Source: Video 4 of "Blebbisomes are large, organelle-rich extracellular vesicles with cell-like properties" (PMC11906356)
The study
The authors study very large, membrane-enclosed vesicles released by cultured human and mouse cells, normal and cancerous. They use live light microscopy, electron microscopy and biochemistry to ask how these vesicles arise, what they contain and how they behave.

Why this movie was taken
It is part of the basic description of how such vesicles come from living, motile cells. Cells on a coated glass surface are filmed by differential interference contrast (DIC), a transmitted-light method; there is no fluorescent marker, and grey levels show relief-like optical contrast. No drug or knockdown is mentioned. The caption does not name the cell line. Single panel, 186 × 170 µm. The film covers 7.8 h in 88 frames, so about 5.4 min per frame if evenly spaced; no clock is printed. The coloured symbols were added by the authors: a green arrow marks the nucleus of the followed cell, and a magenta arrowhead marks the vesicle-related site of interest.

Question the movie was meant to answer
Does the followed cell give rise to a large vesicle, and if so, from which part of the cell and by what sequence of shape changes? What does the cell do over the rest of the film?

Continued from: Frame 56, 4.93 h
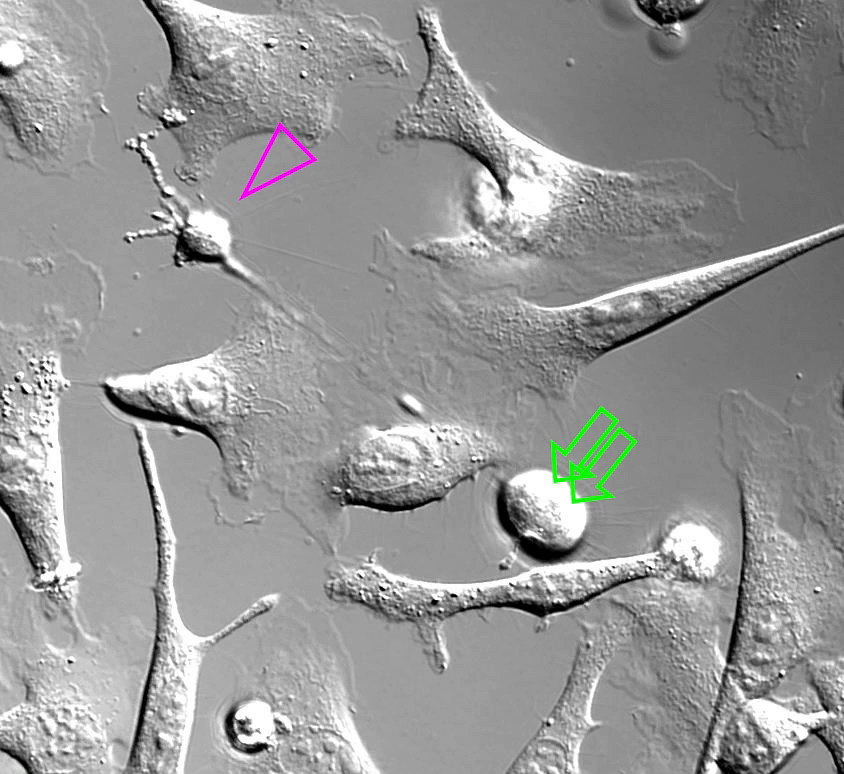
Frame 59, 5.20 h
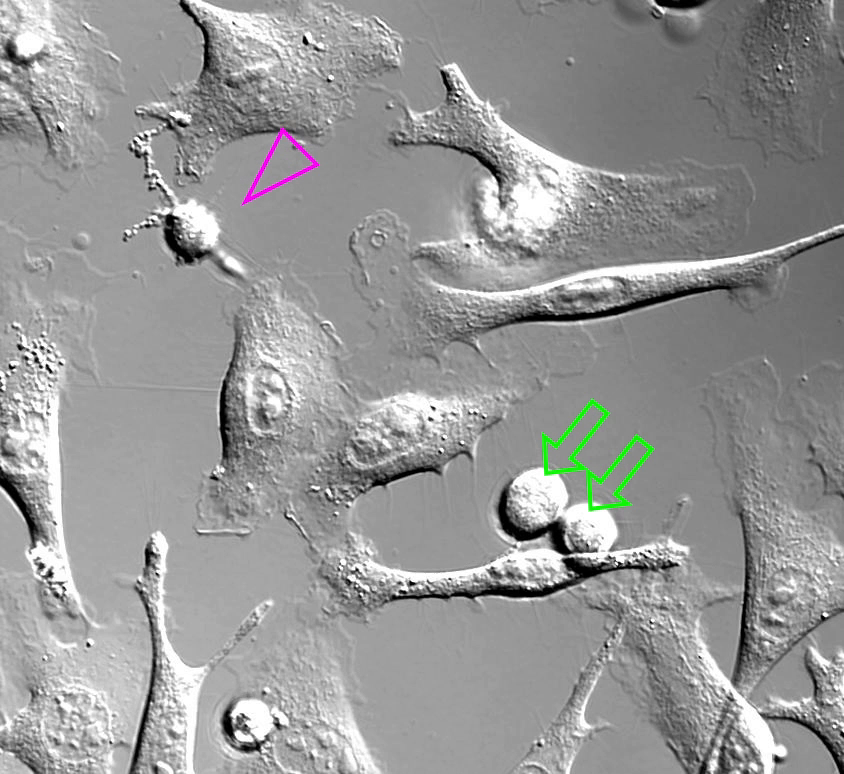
The followed cell divides, confirming that its rounding was mitotic. A deep furrow is present by 5.02 h, only a narrow connection remains at 5.11 h, and by 5.20 h two touching spheres, about 14 and 12 µm across, lie side by side. An actomyosin ring probably drives this constriction; DIC cannot show whether the final bridge has been cut. Their apparent size difference may be partly focus or overlap with the neighbour below.

The shaft now lets go and recoils into the fragment, most likely between 5.02 and 5.11 h. At 5.02 h it still reaches its bead, and fibres on the same line project from the cell. By 5.11 h the bead has left, the fibres at the cell have almost gone and a bright body lies further up the line; at 5.20 h a short rod sits next to the fragment, probably the same material. In that one interval the fragment also jumps some 4 µm away from the dividing cell, reversing its slow drift, as sudden loss of tension would cause. The tapered stalk largely disappears and the fragment rounds to about 11 µm. Breakage on the cell side would make the foot plus retracted shaft a large, nucleus-free vesicle. The break itself is unseen, and bead chains still anchor the vesicle to the surface or the upper neighbour.

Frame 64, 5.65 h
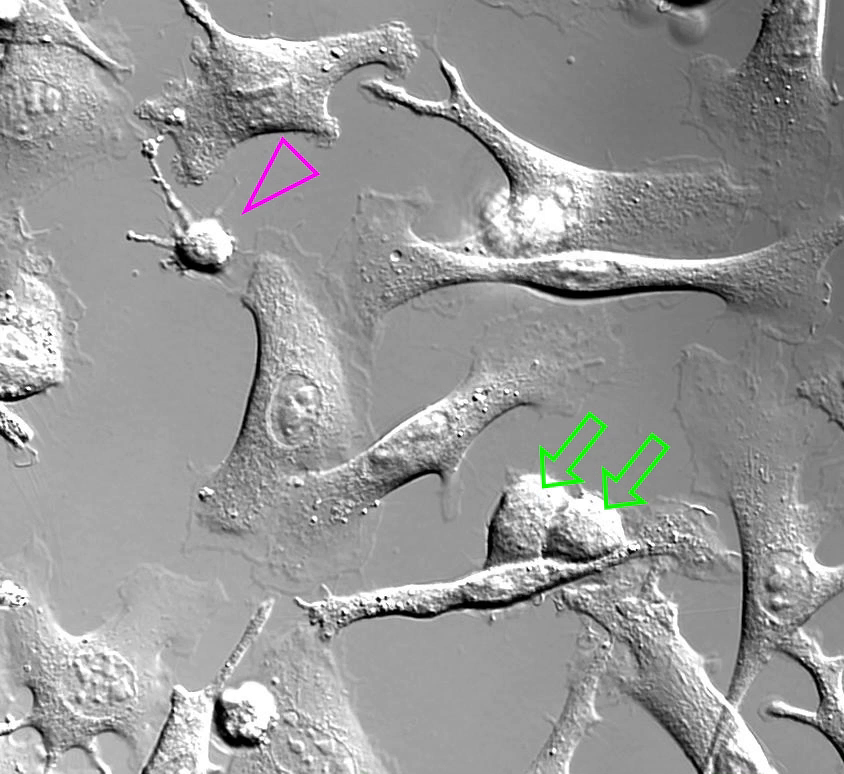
The followed cell has finished dividing its body, and both daughters now leave mitotic rounding. From about 5.38 h the larger daughter flattens its base against the spindle neighbour, and by 5.65 h both are low domes about 16 µm wide with small ruffles on their upper margins. Falling cortical tension and renewed adhesion would explain this. The daughters still press together, so DIC cannot show whether the last bridge is cut. Their sizes are now closer, supporting focus or overlap as part of the earlier difference.

The vesicle absorbs its remaining shaft rod by about 5.47 h and stays compact at roughly 11–12 µm, apart from both daughters and with no visible tether to them. Its surface is not still: the rim is fairly smooth at 5.47 h and set with small knobs at 5.56 h, consistent with blebbing by its own cortex, though 5-min sampling cannot follow single blebs. It shifts about 4 µm away from the upper neighbour while its kinked bead chains straighten, suggesting the chains are loaded. With no parent tether visible, the nearby lower neighbour or fine fibres beside the vesicle may be pulling. It persists without a nucleus but is still anchored, not free-floating.

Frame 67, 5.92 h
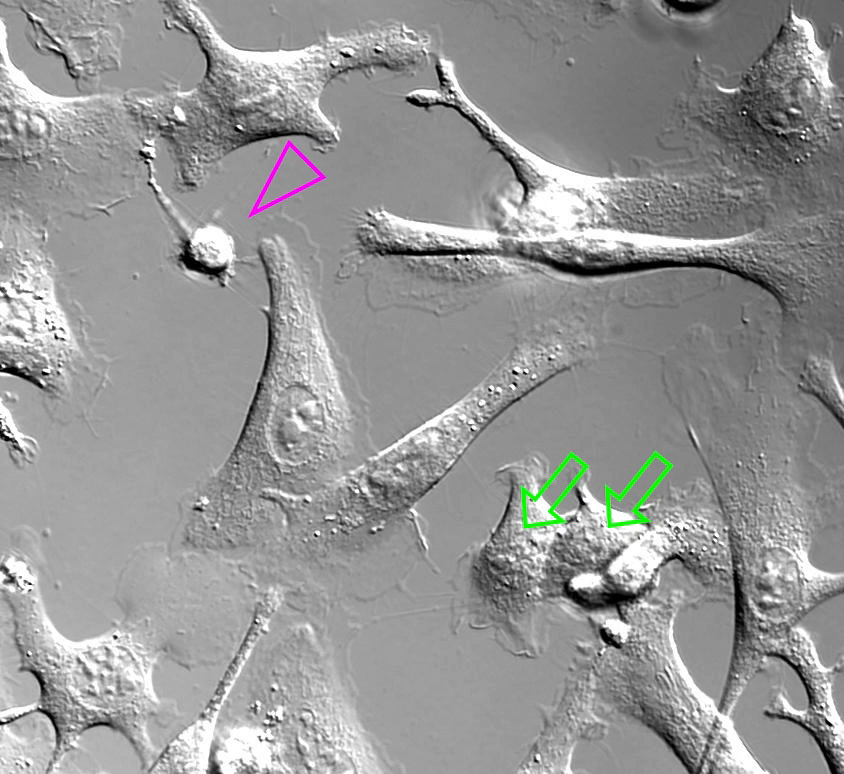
The two daughters now spread back onto the glass in earnest. They flatten from domes into grainy, lower bodies, and by 5.83 h both draw up points on their upper margins, the left one tipped by a ruffling fan. A thin lamella also emerges beyond the spindle neighbour, probably having passed beneath it. Renewed Rac- and Arp2/3-driven protrusion with new adhesions would be typical after mitosis. The daughters still abut, so final abscission remains unresolved.

The spindle neighbour's left arm shortens slowly, then recoils almost 50 µm between 5.83 and 5.92 h, balling up over the right daughter. A rounded body about 6 µm wide appears beside it, possibly a shed fragment or a still-connected part of the retracted arm.

The vesicle stays compact at roughly 10–11 µm and barely moves. Its side arm is lost between 5.74 and 5.83 h, probably released and absorbed, while the remaining upper chain becomes straighter and smoother near the vesicle. Fine fibres reach toward the lower neighbour, strengthening the idea that it, not the parent, keeps the anchor loaded.

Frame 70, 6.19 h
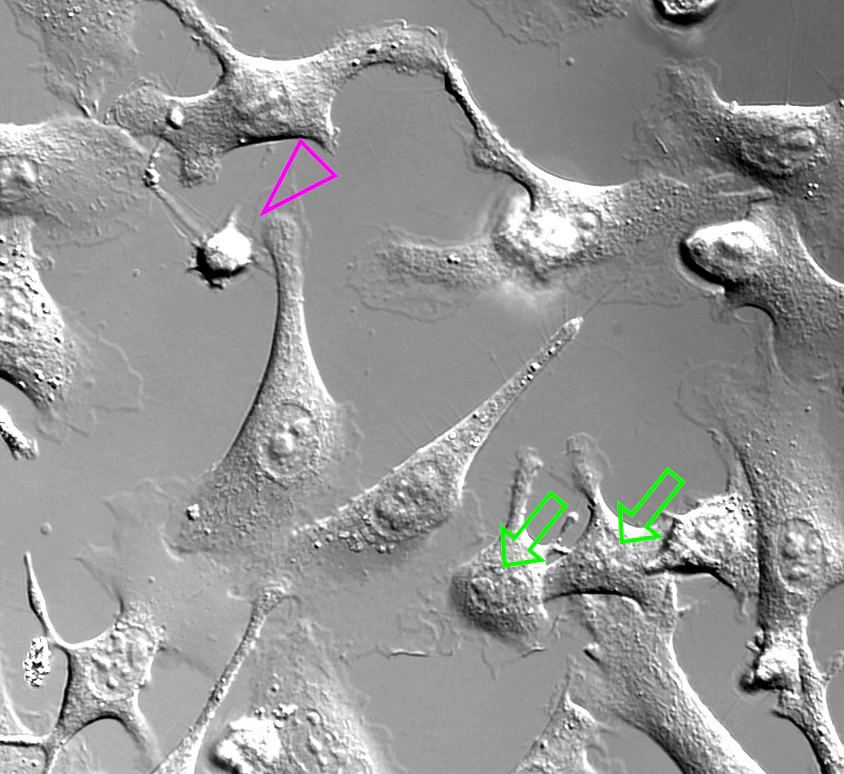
The two daughters now separate as individual crawling cells. Their marked centres move from about 19 to 27 µm apart, each pushes a narrow arm tipped by a small ruffling lamella into the open area above, and a gap opens between the upper parts of their bodies. Opposed traction after mitosis would explain this. Small knobs and strands in the gap could be midbody remnants or retraction fibres, and a lower connection persists, so abscission remains unproven. The left daughter retracts its lower lamella and rounds along that side, so respreading is uneven.

The balled spindle neighbour respreads to the right. The rounded body beside it is gone by 6.01 h, so a stable shed fragment is unlikely. A long spindle cell above the daughters thins its left end, then recoils nearly 60 µm in about 5 min, with no large vesicle visible.

The vesicle stays compact at about 10–11 µm but shifts some 3 µm toward the lower neighbour's advancing tip. Its upper anchoring bead follows and the chain splays into straight strands, while a second fine, beaded strand now runs from the vesicle toward the upper neighbour's near margin. The vesicle is therefore probably held from above at two points while fine fibres link it to the lower neighbour, which supports pull by that neighbour.

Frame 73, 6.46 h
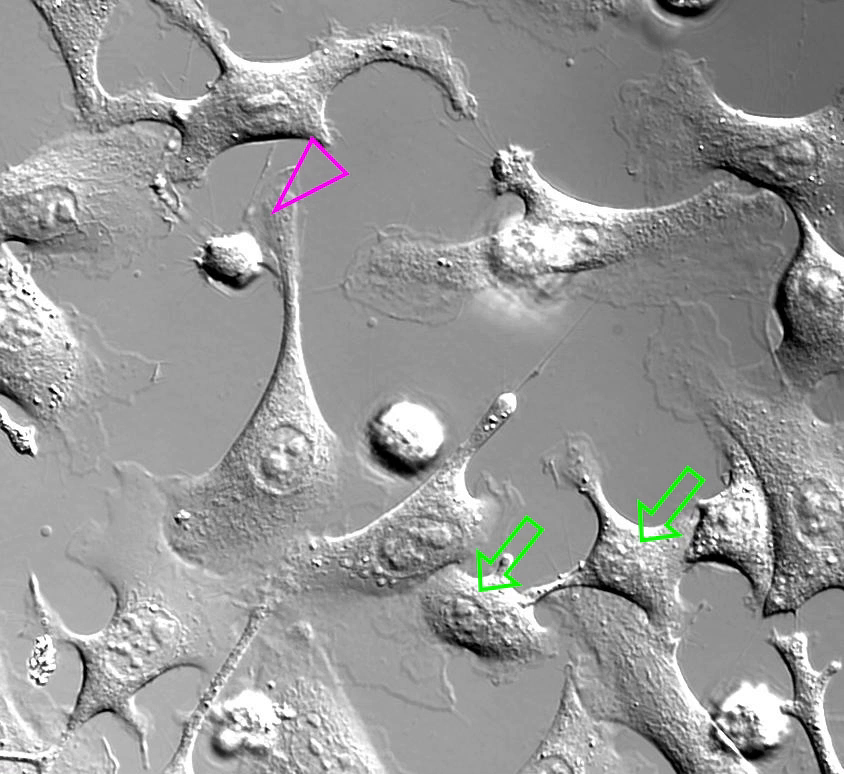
The two daughters pull further apart, still joined by what looks like an intercellular bridge. Their marked centres separate from about 26 to 37 µm, and the lower connection narrows into a tapered, slightly beaded strand roughly 13 µm long. The knobbed strand in the gap collapses onto it by 6.28 h. Traction away from each other probably stretches the bridge, but DIC cannot show a midbody or completed abscission. The left daughter's upper arm loses its ruffling tip, then shrinks to a stub; the right daughter keeps its fan.

The vesicle stays compact at about 11 µm and shifts only about 2 µm, held between two neighbours. The far end of its upper anchoring chain crumples, but fine strands still run from there to the vesicle, and the second beaded strand to the upper neighbour stays straight. A short strand links it to the lower neighbour's lengthening, thinning arm. Small knobs crowd its rim at 6.28 h and are fewer and rearranged by 6.46 h, consistent with continued blebbing, although collapsing fibres could add to them.

The diagonal spindle cell retracts about 23 µm of tail, accelerating and swelling at the tip, without visible shedding. The 15 µm sphere that settles nearby first appears far off at 6.28 h, so it is probably a drifting cell, not a newly released vesicle.

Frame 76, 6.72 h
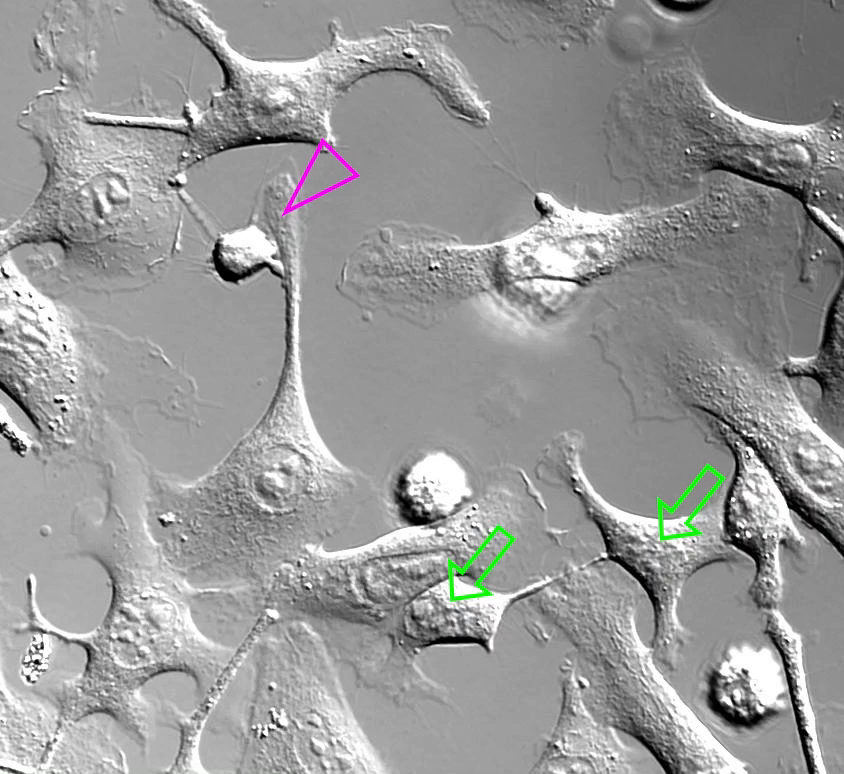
The two daughters keep pulling apart with a probable intercellular bridge still part of their link. Their marked centres separate from about 37 to 48 µm, and the strand lengthens from roughly 13 to 24 µm. It is beaded at 6.54 h, partly hidden by the neighbour's ruffles at 6.63 h, then straight and taut at 6.72 h, when its left part is already the thicker. Some of the new length is therefore probably the left daughter's own tail drawn out against the bridge, and stretching has not visibly cut it. Both bodies now have concave edges between anchored points, as expected from contractile tension, and a nuclear outline is visible again in the left daughter.

The vesicle stays compact at about 11 µm and moves some 2–3 µm until it nearly touches the lower neighbour's arm, joined by a short, thicker stalk. The upper chain is straight from 6.54 h and a second beaded strand also runs to the upper neighbour, so both neighbours probably hold the vesicle. Knobs 1–2 µm wide stand around its rim at 6.54 h and have mostly gone by 6.72 h, as expected if it extends and retracts blebs with its own contractile cortex.

The diagonal spindle cell absorbs its swollen tail by 6.63 h without visible shedding, so a swollen tip alone does not predict release.

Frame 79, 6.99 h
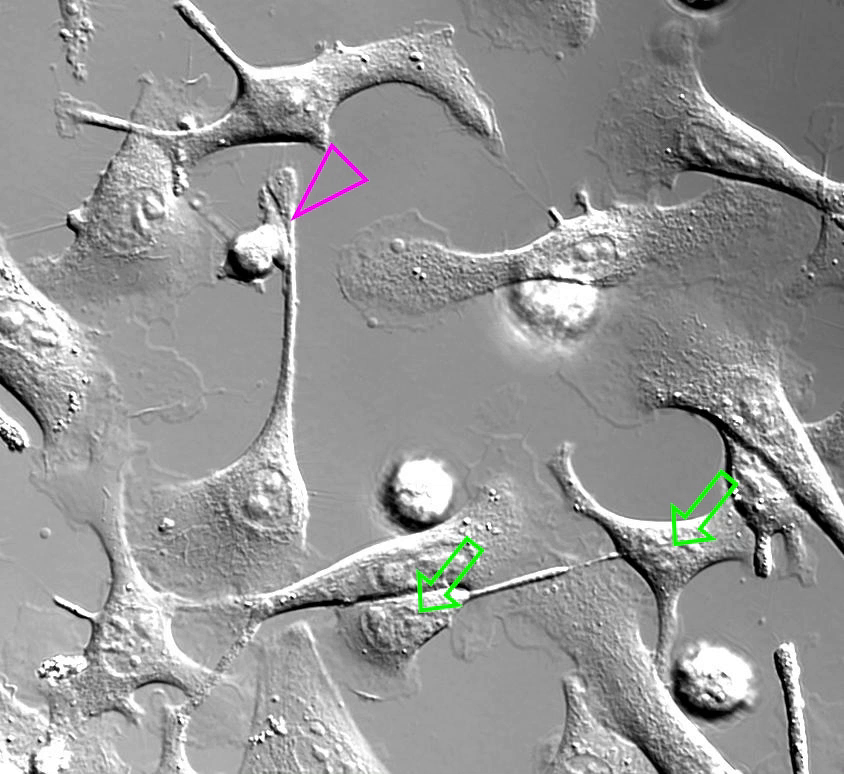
The two daughters keep crawling apart and stay linked, but the link now looks like two parts. Their marked centres separate from about 48 to 58 µm, mostly through movement of the left daughter, and the strand lengthens from roughly 24 to 35 µm. The left daughter draws its near end into a cone by 6.81 h and then a smooth rod, leaving a thinner 12 µm segment ending in a knob at its sister. Much of the new length is thus probably the left daughter's tail, pulled out against the remaining bridge. This daughter also flattens and spreads a lamella on its lower side; abscission remains unproven.

The vesicle is drawn into a smooth, egg-like shape about 14 by 9 µm at 6.81 h, leaning onto the lower neighbour's arm, then becomes rounder and puts out a fresh knob on a short neck by 6.90 h. A tug between neighbours followed by contraction of its own cortex would explain this. It shifts 2–3 µm until it abuts the arm, its stalk no longer distinct by 6.90 h. The upper chain persists but the second upper strand is no longer clear; DIC cannot distinguish adhesion to the arm from uptake or fusion. That neighbour withdraws its right corner after 6.90 h, still extending its arm beside the vesicle.

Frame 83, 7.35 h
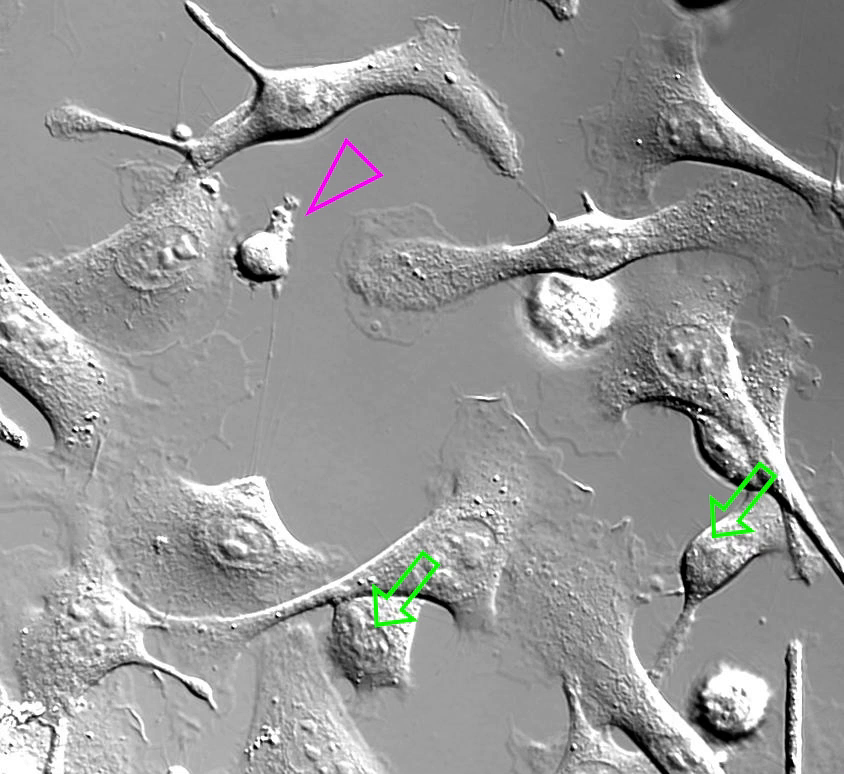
The two daughters become physically separate: their thin connector still spans the gap at 7.17 h, but it is gone by 7.26 h. The left daughter's rod has recoiled to a short tip, absorbed by 7.35 h, while the right keeps a small spike. This fits release of tension when the remaining bridge parts, but DIC cannot distinguish regulated abscission from mechanical rupture. Their marked centres move from about 58 to 77 µm apart, and the right daughter pulls in its upper arm after 7.26 h, still trailing a lower tail.

Beside the vesicle, the lower neighbour's arm narrows to a break or very thin neck by 7.17 h, then recoils about 40 µm into its body by 7.35 h, leaving fine retraction fibres. Its former tip apparently stays on the vesicle and shrivels into a beaded cluster. The compact part remains about 11 µm and moves only 2–3 µm, so it was not engulfed. The upper chain grows faint as the left neighbour's lamella spreads across its line, but beads and short pieces of strand still lie between the upper neighbour and the vesicle. It therefore probably remains tethered there as well as by residual adhesions. The whole object may now contain material from two cells, though fusion is unproven.

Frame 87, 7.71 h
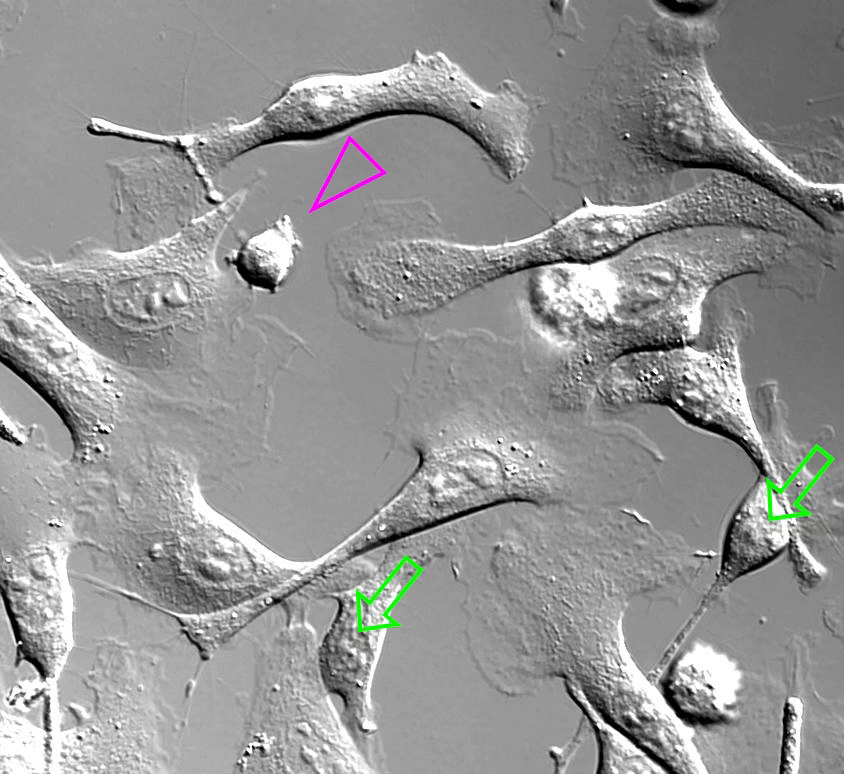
The vesicle now persists although both its parent and its lower puller have let go. It stays compact at about 11 µm and moves only about 1 µm, while the beaded cluster left by the lower neighbour's arm shortens from roughly 9 to 4 µm and becomes bumps on its surface. Condensation or uptake of that material would both fit; fusion remains unproven. Knobs also appear on the opposite side at 7.44–7.53 h and then shrink, consistent with the vesicle's own blebbing. A beaded strand from the upper neighbour can still be followed to it at 7.53–7.62 h, so that tether and residual adhesions probably hold it, even as the left neighbour draws a pointed edge close by.

The daughters' marked centres separate from about 77 to 94 µm. The right daughter moves roughly 13 µm while its lower end stays gripped, stretching its tail from about 18 to 27 µm. It thus repeats the geometry that preceded the vesicle, but has shed nothing. The left daughter narrows into a short spindle.

Beside the right daughter, a neighbour's long, thin tail lets go between 7.44 and 7.53 h and is absorbed by 7.71 h; the upper spindle cell likewise pulls in an arm after 7.53 h. Neither visibly leaves a large vesicle, so recoil remains the commoner outcome here.

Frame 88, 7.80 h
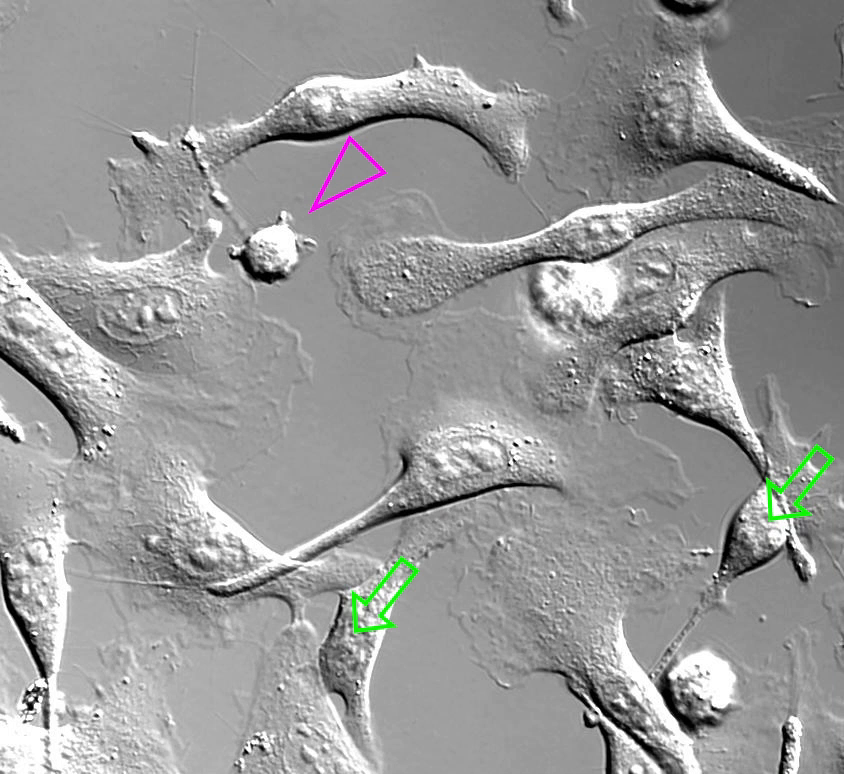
The vesicle ends the film as a compact, nucleus-free body about 11 µm across, separate from both daughters. It looks rounder and shifts only about 1 µm, with a few small knobs still on its surface. The left neighbour's pointed edge recoils nearly 10 µm into a blunt tip, leaving the vesicle in place. With that edge gone, a fine strand is clear again between the vesicle and the upper spindle cell's beaded process, so it is still tethered rather than free.

The daughters barely change, about 95 µm apart. The right one still grips its tail, which has shed nothing by the end.

Recoil continues around them. The upper spindle cell's left rod shortens about 11 µm, leaving fine retraction fibres, while the central spindle cell releases its rear foot as its lamella advances several µm, coupling retraction to protrusion.

Overall, the vesicle most likely formed from a trailing foot plus recoiled shaft, which the cell lost as it divided, although the break itself was not seen.

